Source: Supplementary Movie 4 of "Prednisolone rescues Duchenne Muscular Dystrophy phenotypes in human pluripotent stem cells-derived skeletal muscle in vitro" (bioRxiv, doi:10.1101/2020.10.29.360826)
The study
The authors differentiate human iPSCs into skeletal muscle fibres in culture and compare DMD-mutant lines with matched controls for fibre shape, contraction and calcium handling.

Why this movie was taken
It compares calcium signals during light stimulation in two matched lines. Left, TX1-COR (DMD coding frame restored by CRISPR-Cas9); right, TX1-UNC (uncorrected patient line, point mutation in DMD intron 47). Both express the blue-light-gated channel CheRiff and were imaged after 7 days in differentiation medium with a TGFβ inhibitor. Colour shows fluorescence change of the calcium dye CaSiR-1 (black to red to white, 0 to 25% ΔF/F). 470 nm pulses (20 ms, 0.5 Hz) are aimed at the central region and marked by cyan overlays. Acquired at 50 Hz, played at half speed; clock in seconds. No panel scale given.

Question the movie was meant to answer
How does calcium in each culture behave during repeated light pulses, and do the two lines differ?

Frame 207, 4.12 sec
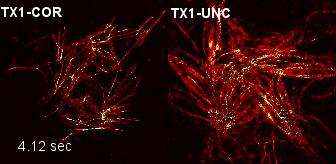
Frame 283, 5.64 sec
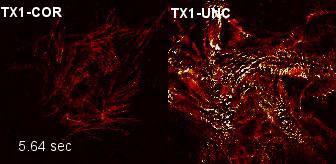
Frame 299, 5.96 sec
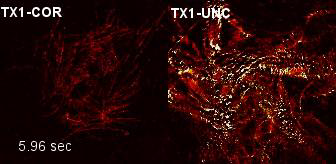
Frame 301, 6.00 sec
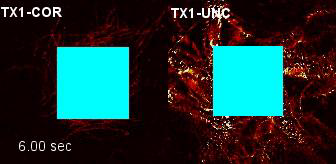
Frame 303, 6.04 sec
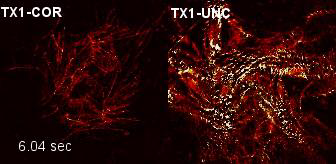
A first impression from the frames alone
The uncorrected layer does not recoil after its first light-evoked contraction and shifts further with later pulses. Seen: smooth, fibre-shaped CaSiR-1 signal turns into dense bright points beside dark gaps between about 4.12 and 4.46 s. This pattern never reverts and changes step by step with later pulses. TX1-COR speckle rises and fades each cycle. Inference: uncorrected myotubes are left displaced from their baseline image after a single twitch. Sustained tension (contracture), slippage, poor adhesion or membrane tearing could hold them there. Dystrophin normally links the cortex to the matrix, so a one-twitch mechanical failure would be relevant. However, the notes say that in Movie 5 the corrected layer carries the lasting speckle, so culture attachment is a strong rival explanation.

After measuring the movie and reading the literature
Twitch leaves lasting speckle in one muscle dish
In one of two filmed dishes of uncorrected Duchenne muscle cells, the first light-triggered twitch leaves a speckled calcium image that never clears, most likely because the cell layer shifted slightly or went out of focus and did not return, but the movement was not measured directly and nothing ties it to missing dystrophin.

A calcium dye image divided by its first frame mixes two signals. Calcium brightens a fibre; a fibre that moves or defocuses puts bright points beside dark ones, as shown in contracting hearts (PMC6224482).

Seen: in Movie 4 TX1-UNC such speckle starts within about 0.1 s of pulse 1 and does not clear. It loses 0-4% of its peak per cycle, against 82-86% in TX1-COR. Relaxation is not the reverse of the rise (r -0.22 to -0.34, COR about -0.98), and removing clipped pixels does not change this. It evolves at pulses and between them. It is absent where the layer did not respond. This full form occurs in 1 of 7 panels, and in 1 of 2 TX1-UNC panels.

Not seen: the movement itself. There are no raw frames. Patch tracking found about 0.1 px after frame 232, and its positive control detects shifts of 1 px or more, so large continuing sliding is unlikely in most of the layer, although two bands drift. A sub-pixel shift or slight defocus would suffice for the speckle, but simulations also predict more dark pixels (16-45%) than the 6.7% measured. I therefore put lasting misregistration at about 75%, not higher, and cannot say whether it is sideways or in depth. Real lasting calcium hot spots remain possible.

Cause is untested. A dystrophin explanation has counts against it: 3 of 4 dystrophin-mutant panels recoil or reverse, while corrected cells in Movie 5 partly do not. Reduced DAG1 and delta-sarcoglycan in TX1-UNC make it conceivable, no more. Weak anchorage of one dish is simpler, since forceful iPSC muscle can detach (PMC11047953); incomplete relaxation is the main alternative.

Consequence: Methods average ΔF/F over the lit region and the passage read names no registration or contraction block. In this movie the regional mean keeps 87-90% of its peak in UNC while the median keeps 61-82%, and UNC/COR is 3.13-fold by mean, 1.88-fold by median. The display is clipped and defocus can raise the median too, so these show direction, not size. UNC stays higher either way. Fig. 5e, six dishes per line, relaxes in every cycle without climbing, so this dish should not be used against the paper's average.

Registered raw frames, or the same pulses under blebbistatin, would decide it.

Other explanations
1. Sustained contraction with calcium incompletely cleared, as the force that holds the layer; about 20%. It overlaps with the best explanation. For: UNC ROI median keeps 0.61-0.82 of its peak, COR 0.51-0.58; Fig. 5e shows higher UNC residual on average. Against: smooth areas relax; thin-film UNC stress returns near zero, under another substrate and stimulus. Defocus also raises the median, so the residual is not clean.
2. Real lasting calcium hot spots without motion; about 12%. For: most patches do not translate and dark pixels are fewer than simulated. Against: neighbouring pixels rise and fall oppositely at pulses.
3. Dystrophin-specific mechanical failure; about 5%. For: Fig. S4 reports less DAG1 and delta-sarcoglycan in TX1-UNC (KCTiP medium, not the KCTi of the calcium dishes). Against: 3 of 4 dystrophin-mutant panels recoil or mirror the rise, and 1 of 3 dystrophin-positive panels partly does not. One dish per panel.
4. Stage shift or whole-field refocus; about 5%. Against: onset with pulse 1, no bright speckle in non-responding areas, though these have little texture.
5. Compression or display; about 3%. Against: COR, in the same frames, reverts.

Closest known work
Nearest: PMC6224482 (opened in passages): motion of contracting hearts makes dark-bright tile-shaped patterns in normalised optical maps. Same artefact. Different: beating hearts, not a pattern that fails to clear in iPSC muscle.
PMC11047953 (opened in passages): forceful contraction of human iPSC skeletal muscle can detach cultures. Same possible cause; days rather than seconds.
PMC8534131 (opened in passages): about 2 µm twitch displacement in control, DMD and repaired iPSC myotubes; no lasting displacement in passages read.
PMC12804846 (opened in passages): DMD myotube death and detachment over days.
PMC8615222 (opened in passages): calcium overload and declining contraction in DMD iPSC myotubes.
PMC4280886 (abstract only): motion-corrected calcium imaging in myometrium.
Left as new: only that the pattern persists from the first twitch in one such dish, and that this can affect its calcium readout.

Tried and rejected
Patch tracking (stopped by a script error after one COR interval, 0.14 px): I first set it aside as blind because of the fixed divisor. The positive control shows it does detect shifts of 1 px or more, so it stands as evidence against large lateral motion after frame 232; the control used whole-pixel peaks and proxy textures. Near-black count: 6.0% UNC, 6.7% COR, no difference, against a simple motion account. Dipole direction: top correlation 0.11-0.17, no coherent field. Band drift: clear in two, little in others. Defocus simulation: could not separate shift from blur. The 3.13-fold UNC/COR regional mean comes from the clipped display; in simulation clipping at zero inflates the mean (0.5 px shift: 4.10 clipped, 2.94 unclipped in texture A), while clipping at 25% acts the other way, so it is not the authors' value. ΔF/F values use summed RGB as an approximate inverse of the colour map.

